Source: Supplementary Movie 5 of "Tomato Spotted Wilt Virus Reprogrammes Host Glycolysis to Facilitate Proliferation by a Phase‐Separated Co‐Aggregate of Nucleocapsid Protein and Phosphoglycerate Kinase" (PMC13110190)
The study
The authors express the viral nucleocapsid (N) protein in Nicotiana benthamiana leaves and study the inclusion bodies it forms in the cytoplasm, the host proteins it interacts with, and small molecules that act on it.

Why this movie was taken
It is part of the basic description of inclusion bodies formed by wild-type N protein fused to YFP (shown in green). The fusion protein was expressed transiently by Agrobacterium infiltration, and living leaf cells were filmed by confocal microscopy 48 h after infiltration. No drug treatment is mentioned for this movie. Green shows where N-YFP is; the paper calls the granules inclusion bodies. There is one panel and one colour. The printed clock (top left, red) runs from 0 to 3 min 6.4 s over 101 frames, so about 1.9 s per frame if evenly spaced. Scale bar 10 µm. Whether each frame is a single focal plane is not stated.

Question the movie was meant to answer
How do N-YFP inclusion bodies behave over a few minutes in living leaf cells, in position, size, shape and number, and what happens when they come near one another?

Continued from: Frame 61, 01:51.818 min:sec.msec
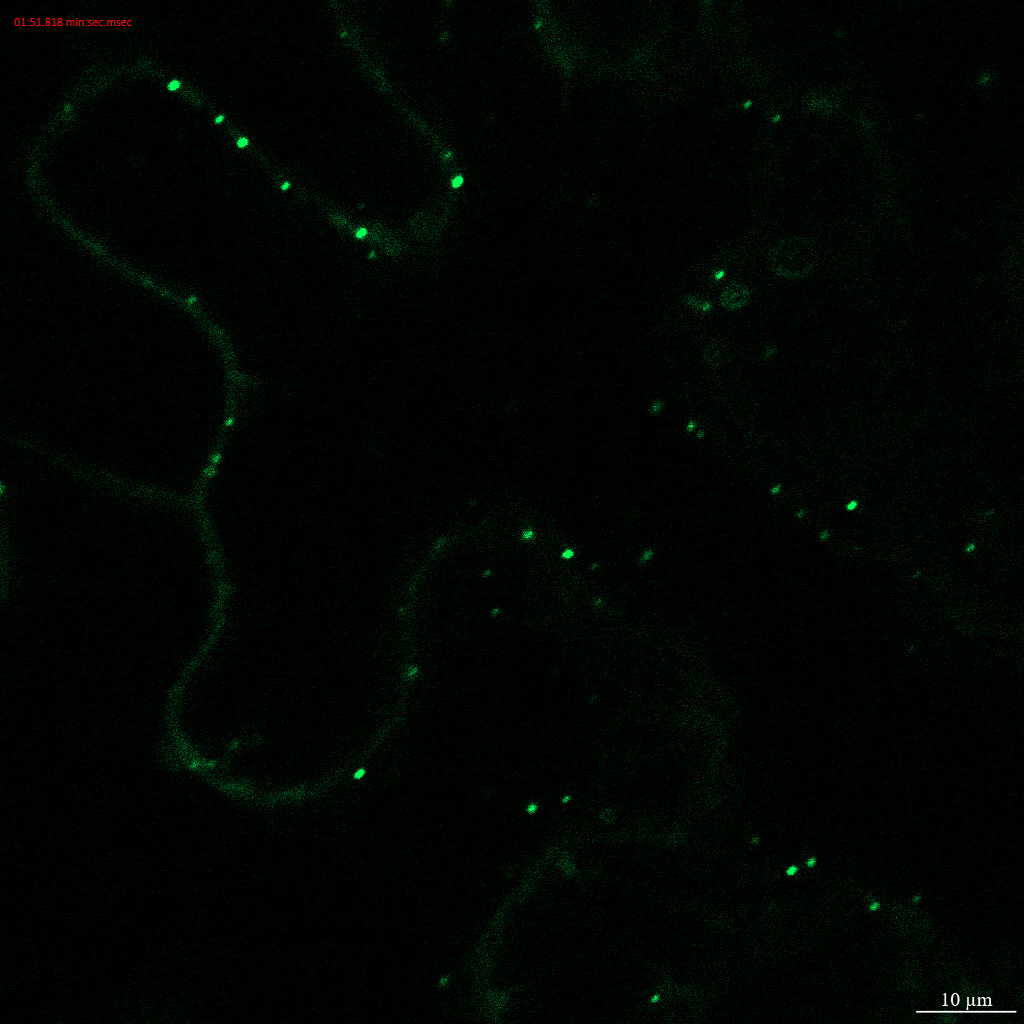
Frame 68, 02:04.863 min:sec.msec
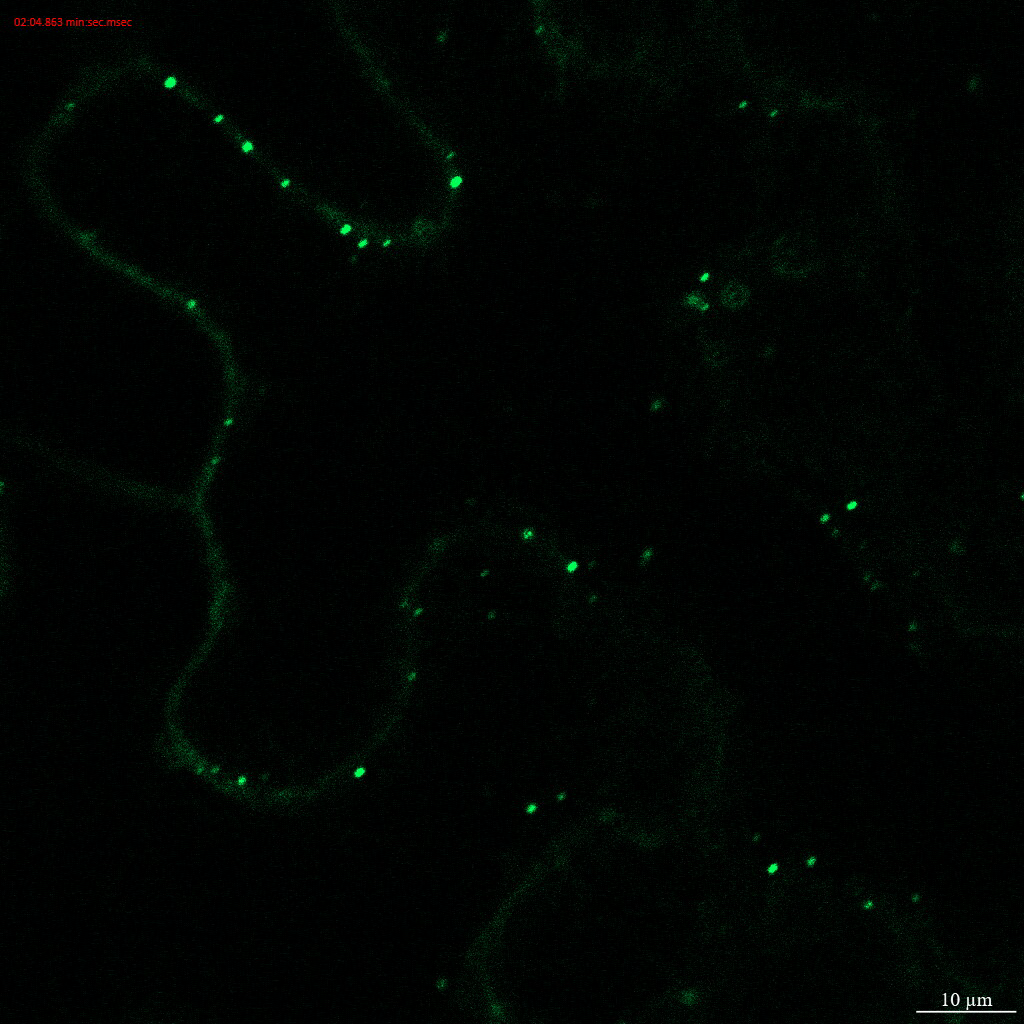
Streaming in the right-hand cell now carries inclusion bodies as a convoy. A close pair travels about 16 µm along the cortex in 13 s (mean about 1.2 µm/s). The two blend briefly, reappear about 2 µm apart, spread to almost 3 µm, then close to 1.7 µm. Several bodies ahead probably shift the same way, while a bright one beside the path stays parked. A shared actomyosin stream with selective anchoring would explain this better than diffusion.

At the base of the upper lobe, a bright body slides back about 1.5 µm along the band, and a smaller one that had trailed 2–3 µm behind, off the band, comes up beside it: an arrival by transport, not a division. Two smaller bodies there then converge into one compact spot within about 4 s, but a faint body lies nearby afterward, so fusion is again unproven. Another body approaches at about 0.5 µm/s and stalls 2.3 µm short.

Near the scale bar, the bright body keeps going the same way but slows almost to a stop, leaving its neighbour nearly 4 µm behind. The upper-row candidate stays single, now for roughly 20 s, which strengthens the case for fusion without excluding tight adhesion.

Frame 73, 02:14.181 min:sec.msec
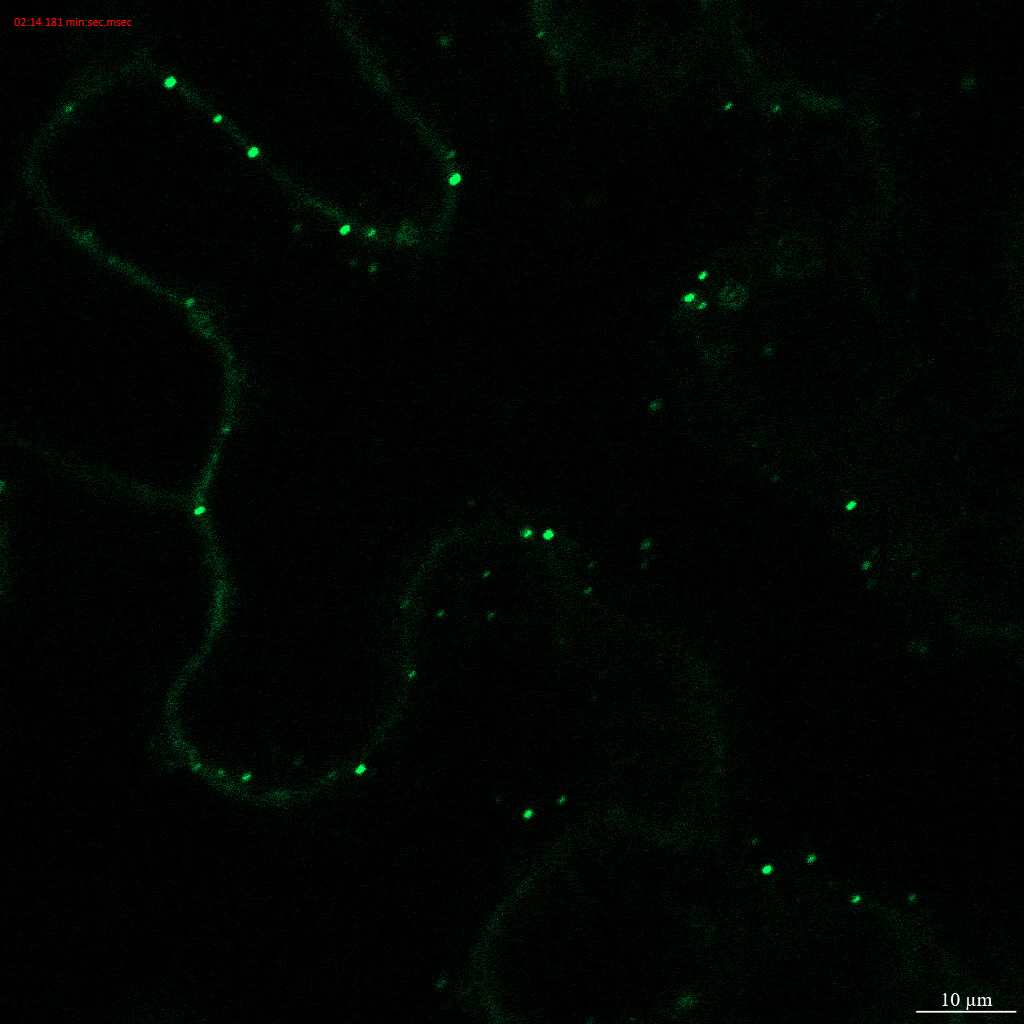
The inclusion bodies are again carried together and halted short of fusion. In the central lobe, the bright body, itself the product of the earliest merging, runs along the cortex toward a parked neighbour, starting about 5.5 µm away and peaking near 1.3 µm/s. It brakes at about 1.6 µm, then eases back to 2.1 µm. At the base of the upper lobe, two bodies close to about 1.3 µm, then separate to 3.5 µm as one leaves the cortical band and dims, probably because cytoplasm carries it out of focus.

Transport also gains a route: a body brightens below the three-way wall junction and runs about 5 µm to it, at 1–1.6 µm/s, brightening probably by entering focus. In the right-hand cell, a convoy member moves about 3 µm in one frame interval, passes the parked body, then almost stops, consistent with streaming plus local anchoring.

The upper-row fusion candidate also sets off. After staying single and compact for about 26 s, it slips along the band, then leaves it by nearly 3 µm in one frame interval (about 1.5 µm/s) and dims sharply. It travels as one body with no partner left behind, as a fused or firmly joined pair would, but its dimness now limits the test. The large body beside it stays in the row.

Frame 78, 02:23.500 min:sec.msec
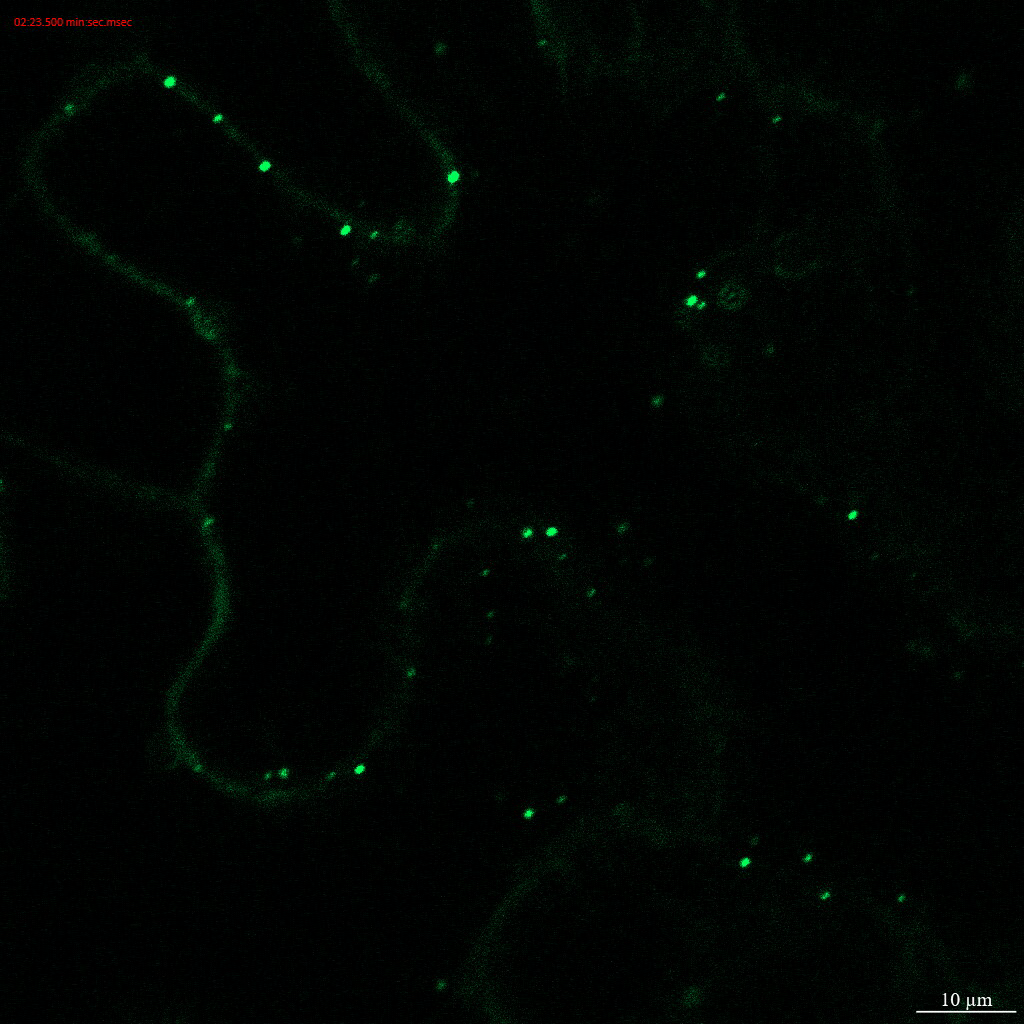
The inclusion bodies keep switching between transport and near-arrest, and close approaches still do not end in visible merging. On the lower-left lobe's cortical band, probably the same two small bodies advance 4–5 µm, close from 2.6 to about 0.8 µm, then are 1.5–2 µm apart, a resident third making their identities less certain. The body at the three-way wall junction first creeps about 1 µm toward the incoming wall, then reverses and runs about 2 µm down the band at 0.4 µm/s, dimming, probably by leaving focus. Reversal suggests a change of track or local stream.

Near the scale bar, one body hardly moves for about 4 s, jumps about 2 µm in one frame interval, then slows, while the brightest glides more steadily at about 0.25 µm/s. Such unequal motion argues against one uniform flow.

The central-lobe pair stays parked 2.1–2.4 µm apart. In the upper row, the large body, which took no part in the merging there, shifts about 1.7 µm along the band while staying compact. The merged body is now a dim spot drifting off the band, with no second body resolved beside it; it is too faint to say more about fusion.

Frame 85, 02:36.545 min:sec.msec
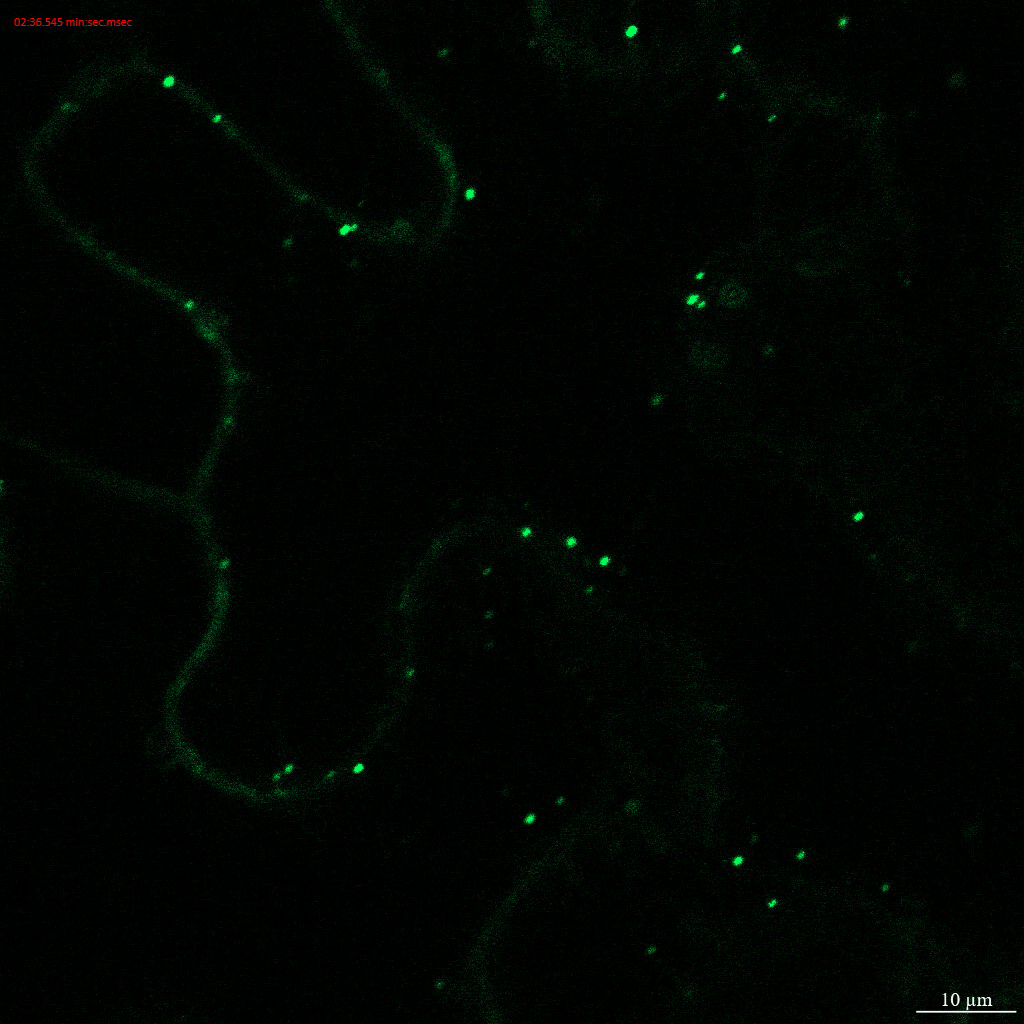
Individual inclusion bodies leave their cortical sites while close neighbours stay anchored, so tethering appears to be set body by body. In the upper row, the large body creeps, speeds up to about 1.3 µm/s, leaves the band and dims over about 8 µm, probably by losing focus. It takes much the same way off the band as the merged body before it, which suggests a recurring route. The adjoining lobe's large body holds for several seconds, then steps off the band and stalls. In the central lobe, one parked partner departs, widening the gap from 2.5 to 4.6 µm; a third body brightens as it approaches. Proximity therefore did not commit that pair to merging.

A new encounter begins at the base of the upper lobe: a small body hovers 2–3 µm from a bright one, then closes to about 1 µm, and both remain resolvable. The remaining upper-row bodies show no splitting.

The junction body continues about 4.5 µm down the band, so its earlier dimming was not dissolution. Bodies appearing near the top edge probably arrived by transport or entered focus rather than forming anew.

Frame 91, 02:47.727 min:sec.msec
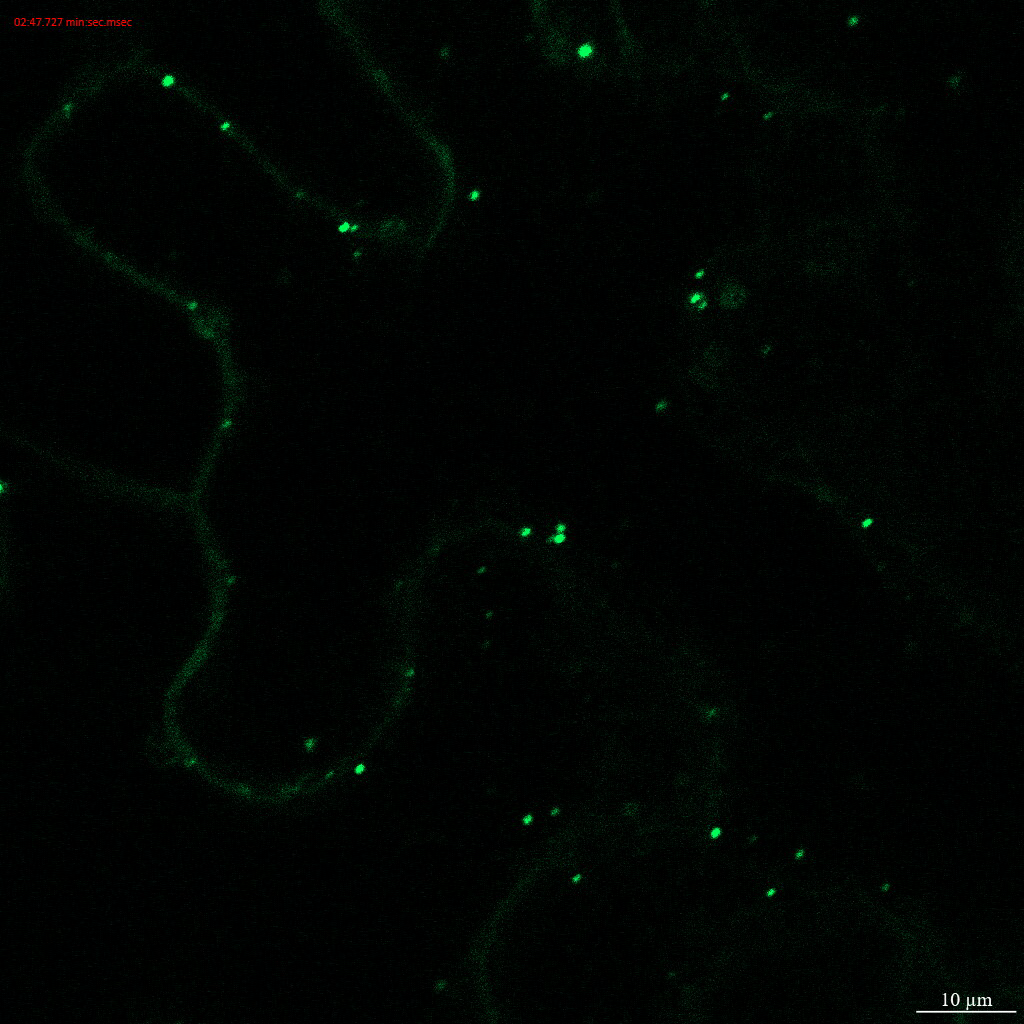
The inclusion bodies can now be seen holding contact without fusing. In the central lobe, one bright body jumps about 3.4 µm in one frame interval (near 1.8 µm/s) to meet another. They first look like one elongated body, but within about 4 s the axis swings round and two bodies resolve about 1 µm apart, and they are still two at the end. They creep together toward the parked neighbour and do not round up. Adhesion or a shared tether probably holds them, arguing against rapid liquid-like coalescence here. The pair at the base of the upper lobe likewise stays about 1 µm apart.

Streaming still delivers bodies to anchoring sites. Inside the lower cell, probably one body covers about 10 µm, peaking near 3 µm/s, brightens and stops near the cortical band. On the lower-left lobe, two small bodies leave the band inward, perhaps along a strand; only one remains visible, so merging, overlap or loss of focus are all possible. A large body near the top edge sharpens from a blur over 4 s, indicating entry into focus, not growth.

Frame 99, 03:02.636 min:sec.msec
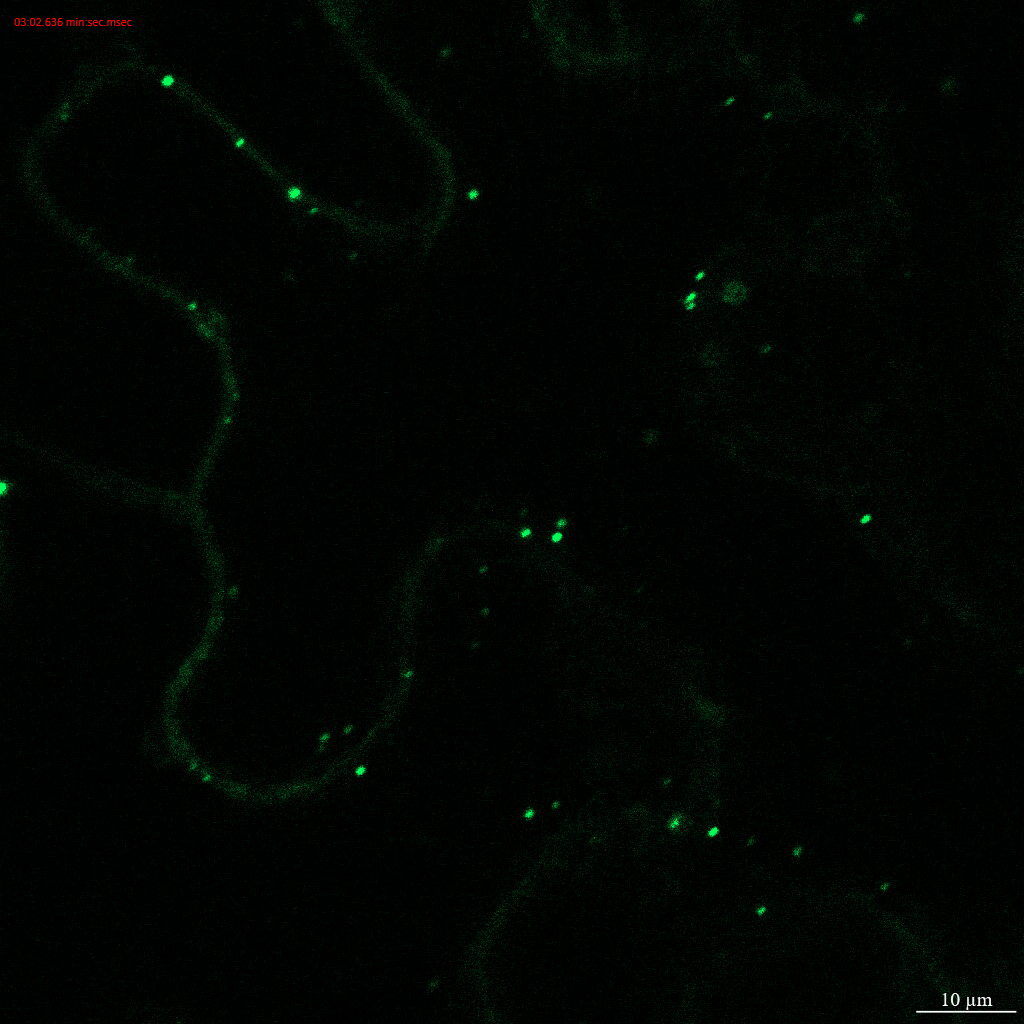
Transport is now pulling apart inclusion bodies that had rested side by side. At the base of the upper lobe, the bright body leaves its small partner and glides about 6 µm along the cortex at 0.3–0.5 µm/s. The partner lags for several seconds and then follows, so a 1 µm gap widens to 3.3 µm and ends near 2.6 µm; adhesion, if any, was weak. A body farther along the band creeps the opposite way, which suggests separate tracks, or the cytoplasm of two cells flanking one wall.

Lasting proximity still does not bring rounding up. In the right-hand cell, a close pair reorients but stays about 0.9 µm apart, and the central-lobe pair loosens to 1.5 µm. On the lower-left lobe, the second body now lying inward is a newcomer: it slid several micrometres down the lobe's other flank, then turned inward. It is therefore not the missing partner, and what became of that one stays open.

In the lower cell, the body that had stopped by the band stays parked for several more seconds, sets off at about 1–1.7 µm/s and fades. Shortly afterward a blurred spot sharpens about 4 µm from a parked bright body; the frames do not show whether it is the same one. The large body at the top edge drifts out of the field, so its loss is not dissolution.

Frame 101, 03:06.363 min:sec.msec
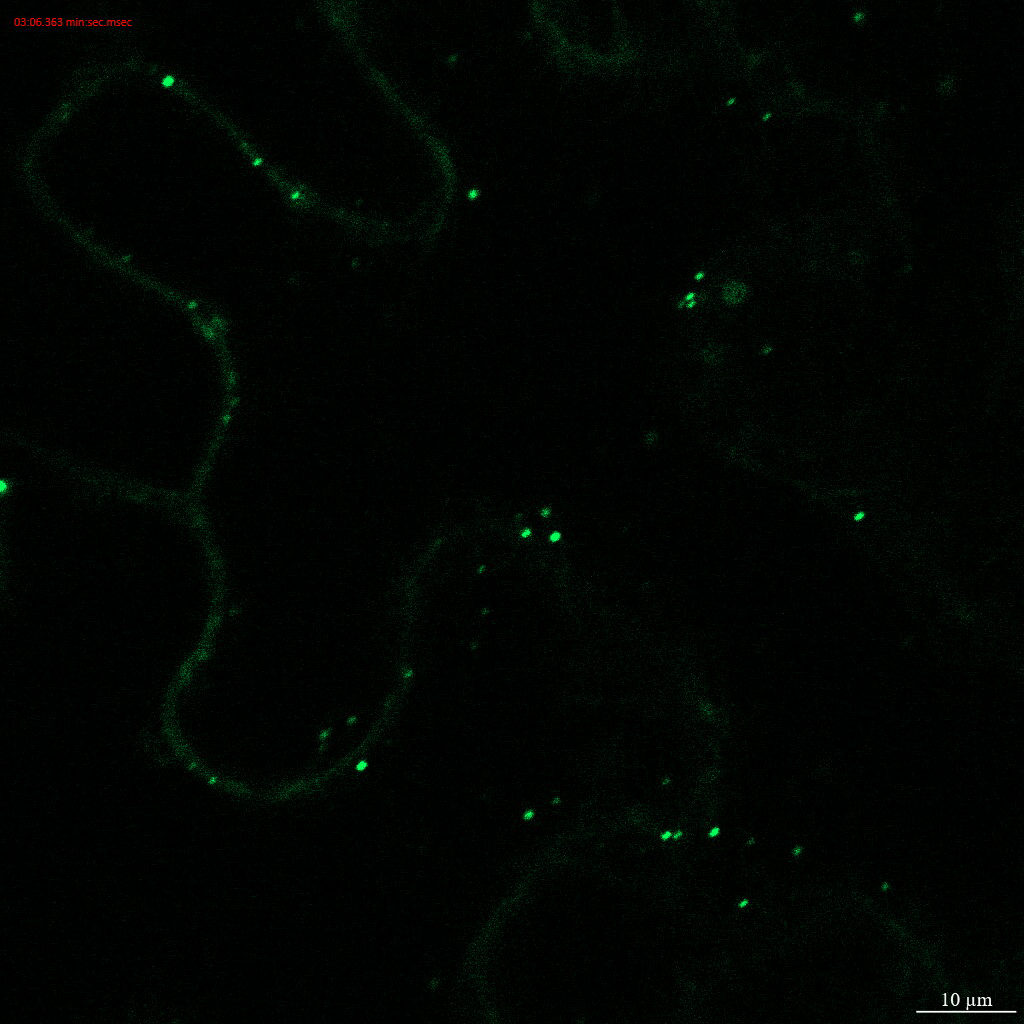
Contacts between the inclusion bodies remain reversible to the end of the movie. Above the lower wall, one irregular spot elongates, then resolves into two bodies about 1.2 µm apart, while a bright body a few micrometres away stays parked. They had probably been overlapping below resolution, although fission is possible. In the central lobe, the small partner of the loosened pair holds for one frame, then moves off at about 1 µm/s, widening the gap from 1.4 to 2.7 µm; any link was weak.

At the base of the upper lobe, the lagging partner catches up with the bright body and is no longer distinct. What remains is a smaller, dimmer spot with a faint halo, which suggests overlap plus focus loss more than fusion. The body farther along the band still advances toward them at about 0.7 µm/s.

Over three minutes, inclusion bodies persist as discrete, intermittently transported cargoes. Most close encounters end in passing or parting. Two did not: the first central-lobe pair and the upper-row pair each became one compact body that kept most or all of the pair's signal and was never seen to split while it could be followed. They are the movie's best evidence for fusion, short of proof in a view that does not show depth.

